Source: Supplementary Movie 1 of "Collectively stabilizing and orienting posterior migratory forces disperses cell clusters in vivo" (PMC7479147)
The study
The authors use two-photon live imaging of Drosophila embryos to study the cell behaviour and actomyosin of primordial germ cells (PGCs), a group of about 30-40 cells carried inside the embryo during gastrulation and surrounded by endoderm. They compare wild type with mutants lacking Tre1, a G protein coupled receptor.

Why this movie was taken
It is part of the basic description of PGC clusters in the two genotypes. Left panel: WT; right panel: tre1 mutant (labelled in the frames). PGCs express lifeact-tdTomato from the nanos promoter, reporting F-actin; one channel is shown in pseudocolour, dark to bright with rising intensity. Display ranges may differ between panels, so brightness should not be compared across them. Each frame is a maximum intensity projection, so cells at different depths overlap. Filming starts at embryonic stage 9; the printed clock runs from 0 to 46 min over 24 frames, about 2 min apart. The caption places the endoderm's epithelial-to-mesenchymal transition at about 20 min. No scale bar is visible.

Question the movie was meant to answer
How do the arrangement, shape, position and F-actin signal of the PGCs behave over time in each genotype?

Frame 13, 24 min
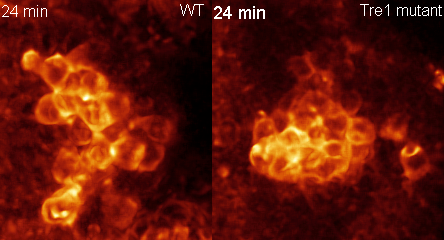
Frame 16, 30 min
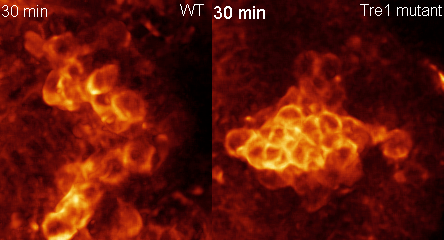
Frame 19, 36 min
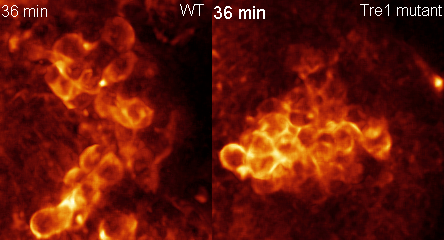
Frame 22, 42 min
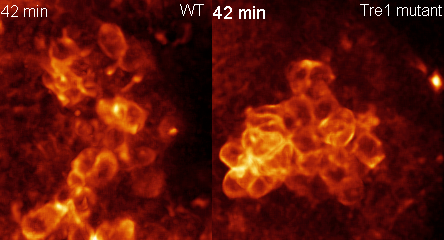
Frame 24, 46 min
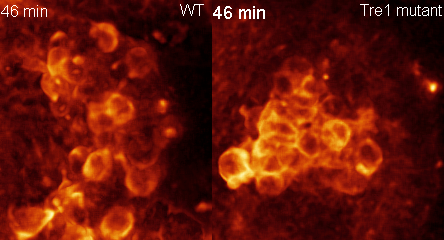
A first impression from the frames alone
Subcellular F-actin-positive bodies lie in the space left by the split. Seen: small round profiles and spots, well below PGC size, are present in the gap from about 32 to 46 min. They are not attached to an obvious cell. Inference: they may be shed tails, blebs or fragments of a PGC. Known: in C. elegans, endoderm removes lobes from PGCs, so uptake of PGC fragments by fly midgut cells is a reasonable question. Deep cells seen in part are an alternative.

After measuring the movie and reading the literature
Small bodies between separating germ cells: mostly tails
Of seven small actin-rich bodies checked near separating fly germ cells, three were still attached to cells, one was a snapped-off tail as the paper already reports, and three, all in or beside the gap, could not be identified.

The main limits first. No body inside or beside the gap is shown to be a detached fragment (0 of 4), and no movie opened carries a marker for uptake, death or endoderm membrane. The claim that survives is narrow: in one wild-type embryo, seven small actin-rich bodies near the separating germ cells comprise two retained tails, one body attached by a stalk, one snapped-off tail and three unresolved.

The bodies are not noise. A blob brighter than 0.107 above its surroundings lies at one place in the left gap in 8 of 8 frames from 32 to 46 min, against 1 of 64 frame-places in germ-cell-free positions.

Identity comes from Movies 2 and 3, single optical planes of the same embryo that register onto this panel; the authors confirm that Movie 3 shows the Fig. 1a cluster. The bright body in the lower right of the gap is the retained tail of an outlined germ cell, arrowed in Fig. 1a. A second spot in the upper group is also a retained tail, and a dumbbell beside it has a stalk to a cell pair. So the first reader's refuting condition is met for three bodies. The one tail that does break off lies in the upper group, not in the gap.

The left-gap body remains open, and a further test went against the fragment reading. A rounder and larger profile is already there at 24-26 min, and by 40-42 min the body looks like a ring rather than a compact speck. Part of a deeper cell now fits better (55%) than a detached fragment (30%). The right-edge spot sits on a dim round profile and cannot be assigned.

Independent repeats are not established. Movie 12 shows a small ring in the cavity in its last three frames, in a single plane; Movie 5 shows none in the seven frames viewed; Movie 8 ends too early.

The source paper already states that rear foci are retained as tails or 'snapped off and left behind in the endoderm cavity'. Figures 1, 2, 3, 5 and 6 were viewed; Supplementary Fig. 1 was not supplied. The passages read give no count of left-behind bodies and no fate. The nearest other results are vesicles budding from germ cells in Neurl4 mutants (PMC4542285) and removal of germ cell lobes by endoderm in C. elegans (PMC9536838). Neither was seen here. The sighting is sound but ordinary: its main explanation is in print, the cause of snapping is the authors' and untested here, and only the fate of snapped tails is open.

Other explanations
Needed but impossible here: z-stacks and a membrane or nuclear marker for each body, an endoderm phagosome or acid marker, a caspase reporter. (1) Body (a) is part of a PGC or other cell at another depth: favoured by the larger profile at frames 13-14 and ring at frames 21-22, no depth data; 55%. (2) Body (a) is a retained tail whose cell is hidden: shown for (121,152), not for (a); 10%. (3) Bleb or death fragment: no marker, no cell seen breaking up; 5%. (4) Endoderm uptake or biting: no marker; the dim halo round the right-edge spot is equally a deep PGC with a focus; under 5%, untested. (5) Noise: disfavoured, 8 of 8 frames against 1 of 64 control frame-places.

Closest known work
PMC7479147 (source, opened by keyword passages): nearest; same embryo and same event, tail snapped and left in the cavity. Left as new: only a count in one embryo and an unresolved body in the gap; nothing on fate. PMC4542285 (opened by keyword passages): Neurl4-reduced fly PGCs bud Vas-positive vesicles, still seen at stage 10; a mutant phenotype beginning before dispersal. PMC9536838 (opened by keyword passages): C. elegans endoderm cannibalises PGC lobes; no uptake shown here. PMC11165723 (review, opened for keywords): no passage on left-behind Drosophila fragments returned. PMC11473597 (abstract only, not opened): migrasomes, material shed from retraction fibres.

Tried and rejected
First control threshold used all 24 frames and was contaminated by the early cluster (maximum 0.284); replaced by frames 17-24 and by a place-matched test. My earlier view that body (a) is a steady fragment was weakened by its earlier and ring-shaped appearances. PGC diameter by line profile failed, so no size in micrometres is given. Movie 2 and 3 crops do not cover body (a). The tre1 panel is no clean negative: no gap opens and projection hides the interior; the paper says foci were rarely seen there. Seven searches on fragments, engulfment and tails and one on migrasomes found no report of fly midgut uptake of PGC fragments; absence is limited to these searches.

